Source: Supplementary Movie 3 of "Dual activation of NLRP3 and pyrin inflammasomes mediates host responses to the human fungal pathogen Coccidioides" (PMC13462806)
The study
Coccidioides is a fungal pathogen that meets host cells in three forms: arthroconidia (inhaled spores), spherules (large, round, walled structures) and endospores (small cells released from spherules). It can also grow as hyphae. The authors expose mouse macrophages and neutrophils to the different forms and study cytokine release, cell death and fungal growth.

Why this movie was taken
Live endospores were collected from macrophage cultures with burst spherules, passed through 40 µm and 5 µm filters, washed, and added to fresh wild-type mouse bone marrow-derived macrophages at a multiplicity of infection of 0.01. Single panel: grey is the transmitted-light image of the culture; green is autofluorescence, used to outline the spherule wall. Live-cell imaging, probably on an Incucyte; one image every 4 h for 40 h, with the clock printed at top left (hours first). Scale bar 100 µm. The Coccidioides species is not stated for this movie, nor is any cell-death dye.

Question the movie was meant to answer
What happens to the endospores and the macrophages over time in this co-culture, and what form does any fungal growth take?

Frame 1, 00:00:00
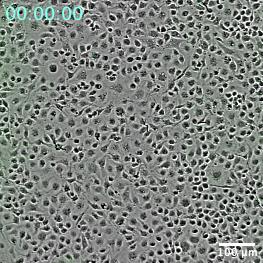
The culture pairs bone marrow-derived macrophages with a few *Coccidioides* endospores. Macrophages are adherent phagocytes that recognise fungal wall components, for example through Dectin-1, engulf small particles and release cytokines. Endospores, a few micrometres wide, are small enough to be swallowed. In host tissue each normally swells into a walled spherule, divides internally and bursts to release new endospores, and the spherule soon becomes too large for one macrophage to engulf. The fungus can instead grow as polarised hyphae. The experiment asks which route the endospores take here, and whether the macrophages contain them or die.

At the start, the macrophages form a dense, apparently intact layer. Many are compact and rounded, others are spread flat with granular cytoplasm around the nucleus, and some are spindle-shaped, a mixture usual for these cultures. I see no widespread lysis. At one endospore per hundred macrophages, only a handful are expected among the many hundreds of cells here, and none can be told apart from macrophage granules or debris at this resolution. No autofluorescent spherule wall stands out; the faint signal is diffuse background. The few dark, thin, angular profiles between cells are probably elongated macrophages, though carried-over hyphal fragments cannot be excluded; growth over the next frames would distinguish them.

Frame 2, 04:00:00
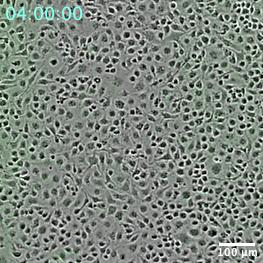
The macrophages remain a living, motile layer four hours in, and the fungus has not yet visibly grown. Many cells keep roughly the same neighbours, while others have shifted or changed shape; several in the lower-middle of the layer now look more stretched, with thin processes between neighbours. This is ordinary cytoskeletal remodelling in adherent macrophages and cannot be pinned on the fungus, since so few endospores were added.

The dark angular profiles I left open earlier now look more like macrophages: several have changed shape or are no longer recognisable, and the long process beside the very large flat cell has bent and thinned. A hypha would be expected to keep its walled shape and extend at its tip.

One cell near that large flat cell is now rounded with a bright rim, perhaps detaching, dividing or dying, but there is no spreading lysis. The slightly stronger diffuse autofluorescence outlines no spherule wall. Endospores may already be engulfed, but at this resolution that cannot be seen.

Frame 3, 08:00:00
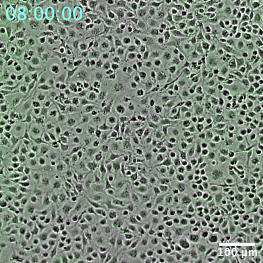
The macrophages are still alive and moving, and no fungal growth is recognisable at eight hours. The very large flat cell and the cluster of compact cells beside it keep their arrangement while neighbours rearrange around them. The thin process below that flat cell has straightened and now carries a thicker, darker middle, which fits a spindle-shaped macrophage body sliding along between its neighbours better than a hypha extending at its tip. A branched dark profile has become more obvious to one side of the flat cell; it is probably another stretched macrophage, but an early hypha cannot yet be excluded.

The rounded, bright-rimmed cell near the flat cell is still there, or replaced by a similar one, and is smaller. Rounding that lasted four hours would be unusually long for mitosis, so a dying or loosened cell is more likely. Nothing suggests that death is spreading. Any endospores could be engulfed, dormant or preparing to grow below visible size.

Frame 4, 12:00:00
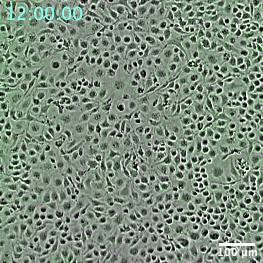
Tight knots of small, bright-rimmed bodies are now forming within a macrophage layer that otherwise stays intact. The clearest case lies beside the very large flat cell, where a loose chain of elongated cells has become a compact knot. Similar refractile knots have tightened or become clearer at a few other places in the layer. The bodies may be endospores starting to swell among or inside macrophages, macrophages gathering around a fungal particle or a dying neighbour, or rounding, fragmenting cells. Their dark cores, about 5 to 10 µm wide, overlap in size with ordinary macrophage cell bodies, so size does not decide. No spherule wall shows by autofluorescence, so I cannot say that a fungus sits in any knot.

The branched profile I left open is probably a macrophage: its dark body has moved tens of micrometres toward the flat cell and lost its branched outline, whereas an anchored hypha would lengthen from a fixed base. The spindle cell below the flat cell has also slid along its track. No hypha is recognisable, and death is not visibly spreading.

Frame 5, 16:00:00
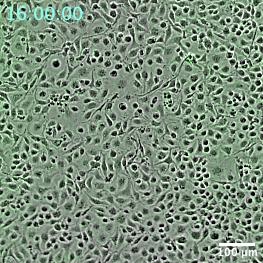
The first focal autofluorescence of the movie has appeared, in the upper right of the layer, where a knot of refractile cells sat at 12 hours. It is small, about 14 µm across, and irregular and does not yet outline a round wall, so it could be an endospore beginning to swell into a spherule or an autofluorescent dying cell. Persistence and rounding into a ring would favour the fungus. A long, thin process now curves up to this spot, but much of it was already there at 12 hours along a chain of stretched cells, so it is probably macrophage; a hypha is not excluded.

The knot beside the very large flat cell has loosened, so gathering there was not a steady build-up. Elsewhere, including near the centre of the layer, clusters have opened into groups of small, dark, rounded bodies. They may be swelling endospores whose walls are still too faint to detect, fragmenting macrophages, or small cells crowding together; without a wall signal or a death dye I cannot tell. Most macrophages remain attached and keep changing shape, with no spreading lysis.

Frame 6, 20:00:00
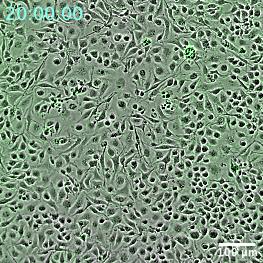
Autofluorescence is now building at several separate sites, which makes fungal growth more likely, though none yet shows a clean spherule wall. The focus in the upper right has persisted and grown from a small irregular speck into a rounded, lumpy cluster about 30 µm across. A second, smaller cluster has appeared nearby, and a weaker, irregular patch lies within the knot beside the very large flat cell. A few foci among many hundreds of macrophages fits one endospore per hundred cells. They could be swelling endospores, perhaps with macrophages packed around them; dying, autofluorescent macrophages remain possible, since several dark bodies fill each cluster.

The process that curved up to the first focus has thinned and partly broken into separate stretched cells, which favours macrophage over hypha. Other knots of small refractile bodies persist with little or no focal signal, so clustering alone does not identify fungus. Most macrophages remain attached and motile, without spreading lysis.

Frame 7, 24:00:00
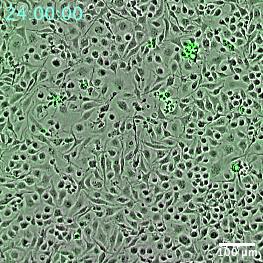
The fungus is now probably growing at many sites at once. The upper-right cluster has brightened and spread from about 30 to 50 µm or more, and the patch beside the very large flat cell has become a compact, rounded focus about 25 µm across, the best candidate so far for a single swelling spherule. Several knots of refractile bodies that had little signal at 20 hours, including the paired knots near the centre, are now autofluorescent. This favours endospores over fragmenting macrophages for those knots: many of the small dark bodies are probably young spherules, their walls thickening as they enlarge. Near the brightest cluster, a stretched, granular profile has lit up along its length, so some bodies may lie inside a macrophage. Dying, autofluorescent cells are not excluded, as walls are not cleanly resolved.

At least one knot lower in the layer remains without clear signal. No hyphae are recognisable, and the surrounding macrophages remain attached and keep changing shape, so any damage is local.

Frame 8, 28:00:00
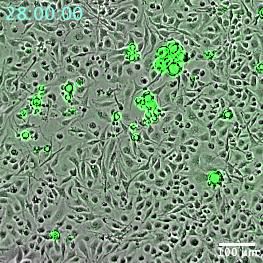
The endospores have now become recognisable spherules, so fungal growth here is by rounded swelling rather than hyphae. In the brightest cluster, which has spread from about 50 to 90–100 µm, the small dark bodies have given way to packed round cells with sharp borders, the largest about 40 µm across. The paired knots near the centre have enlarged the same way, and a dark, unlit group just beside them has become a ringed spherule about 20 µm wide. Many of the small dark bodies were therefore young spherules. Their grouping probably reflects endospores that settled or were gathered together. Refractile groups lower in the layer still lack signal, so not every knot holds growing fungus.

The focus beside the large flat cell has grown to about 45 µm including a beaded rim, which could be attached macrophages or smaller spherules. The largest spherules now exceed what one macrophage could readily engulf. Autofluorescence fills many outlines, so internal division cannot be judged, and I see no rupture. Most macrophages remain attached between clusters, so engulfment, if it occurred, has not stopped growth.

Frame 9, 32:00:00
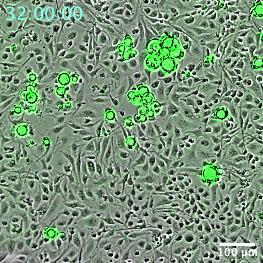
The spherules are now in isotropic growth, each enlarging evenly around a smooth wall; in other work this phase accompanies rounds of mitosis before the spherule divides internally [PMC9015156]. Several well-separated spherules have widened from about 20–26 to 26–35 µm in four hours, which at least doubles their volume. In the largest cluster, individual walls are easier to resolve, with the biggest members about 40–45 µm across, and the whole group now spans roughly 110–120 µm.

Growth is uneven: some foci remain only 10–20 µm wide, so endospores probably began swelling at different times or were held back locally. Macrophages still respond: a rosette of dark cells surrounds one small focus beside the largest cluster, and the spherule beside the large flat cell keeps its beaded rim, more likely attached macrophages. This contact has not stopped enlargement there. The irregular focus that first lit up along a stretched cell has moved 20–30 µm relative to its neighbours without growing, so a macrophage is probably carrying it. Dark shapes within clustered spherules could be overlying macrophages or internal structure. No spherule has visibly burst, no hyphae appear, and macrophages remain attached between clusters.

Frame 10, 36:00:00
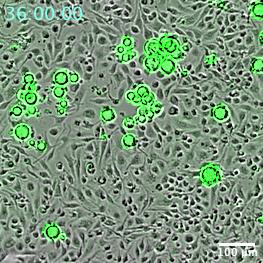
The spherules keep growing isotropically, but at unequal rates. Several separate ones have widened from about 26–33 to 36–42 µm in four hours, again roughly doubling in volume or more, with smooth circular walls. Small members of groups are growing just as fast: the one touching the large spherule in the upper left group went from about 18 to 26 µm, while its large neighbour gained only 2 or 3 µm. Irregular foci in the left and upper groups have resolved into distinct small rings, supporting staggered starts to growth. The largest cluster has hardly broadened overall, although some members now approach 50 µm; crowding or local nutrient limits could slow it, but overlap hides individual diameters.

Macrophages still contact the fungus without stopping the larger spherules. The beaded rim beside the large flat cell persists around a wider body. The small focus inside the rosette of dark cells has stayed within 10 µm of its place and remains small, about 18 µm, as the rosette loosened; the irregular focus nearby has not grown either. Macrophages may be restraining these two, but a late start would look the same. Dark internal shapes do not prove endospore formation. I see no rupture, hyphae or widespread macrophage loss.

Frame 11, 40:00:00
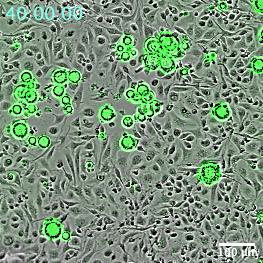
The fungus ends the movie still growing as spherules, and mostly the younger ones are now enlarging fastest. The small spherule touching a larger one in the upper left group widened from about 26 to 35 µm, and the companion of the lower-left spherule from about 15 to 24 µm, while most larger, separate spherules gained 3 µm or less and stand at about 38–43 µm. The lower-left spherule is an exception, growing from about 39 to 47 µm. Slowing could mark a shift from wall expansion toward internal division. The spherule beside the large flat cell has become granular throughout and its autofluorescence is dimmer and patchier, and some members of the largest cluster also look mottled; this could be internal division or macrophages lying over them. No endospores are released.

Stretched cells converge on the small focus near the largest cluster. That focus is now a clearer ring, about 20 µm wide, which favours a late start or incomplete restraint; its irregular neighbour has not progressed. In the lower left half, a small, weakly lit ring stands where an oval cell held ringed bodies at 32 hours, either a late endospore inside a macrophage or a vacuolated, dying cell. The layer persists between spherules, so most macrophages stayed attached without stopping most visible growth. No hyphae are recognisable, and the 40-hour movie captures no completed release cycle.

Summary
Endospores enlarge into walled spherules among phagocytes that contact them but do not stop most of them. From 0 to 8 h the macrophages formed a living, remodelling layer and no fungus was recognisable. By 12 h small refractile bodies stood in tight knots. Later growth shows that many of these were probably endospores, possibly inside or among macrophages, although some knots never gained clear signal. Wall-associated autofluorescence first appeared as one focus at 16 h, then at several sites by 20 h and many by 24 h. Rounded, sharp-bordered spherules were recognisable at 28 h. They then grew isotropically: well-separated ones widened from about 20–26 µm at 28 h to 26–35 µm by 32 h and mostly 36–42 µm by 36 h, with volume doubling or more in most 4 h steps. By 40 h most large separate ones had slowed near 38–43 µm, though one still grew to 47 µm, while younger ones caught up. Macrophages still occupied the spaces between spherules, many now stretched. I saw no rupture or endospore release. In the paper's movie of macrophages given live and killed arthroconidia, ruffled masses beside what look like emptied walls appear only at 56–64 h, so this movie may simply end too early.

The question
The movie answers the fungal part clearly and the macrophage part only partly. Endospores developed into spherules: knots at 12 h, foci at 16–24 h, recognisable spherules at 28 h and smooth-walled enlargement from 32 to 40 h. No hyphae were recognisable; the thin dark profiles changed like stretched macrophages and lacked the wall signal. Macrophages stayed attached through 40 h, some closely around spherules, and did not prevent most visible growth; the density of cell bodies outside the fungus fell by less than 10%. Without a death dye, scattered death cannot be excluded. Engulfment is unresolved, and without endospores grown alone the movie cannot show whether macrophages slow or help growth. In other work, arthroconidia alone mostly became hyphae, while macrophages promoted spherules in a phagocytosis-dependent way [PMC13251436], so help is a real possibility for endospores too.

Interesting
1. About 50 fungal bodies are visible at 40 h, against nearly 800 macrophages at the start, so the early match to one endospore per hundred looks too low. Endospores may have re-clumped after filtration, settled unevenly or been gathered by macrophages. The excess is fairly clear, its cause is not. Counting labelled endospores at time zero and tracking them hourly, with and without macrophages, would separate these.

2. Macrophages become more elongated across the layer: strongly elongated cell bodies rise from about 4% at 0 h to 10% at 20 h and 15–18% by 32–40 h, even far from spherules. The uninfected macrophages in the paper's first movie also elongate over 20 h, so culture conditions alone probably explain much of this. Whether the fungus adds to it needs uninfected wells imaged alongside for the full 40 h.

3. A few foci stay small. One beside the largest cluster was ringed by dark cells, yet became a clear ring by 40 h, so it was probably late or incompletely restrained. Another, irregular focus stayed near 30 µm from 28 to 40 h and moved 20–30 µm in one interval, as if carried by a macrophage. It may be restrained or dead fungus, or an autofluorescent macrophage; confidence is low. Confocal imaging with wall, phagosome and viability markers would distinguish these, and blocking uptake would test restraint.

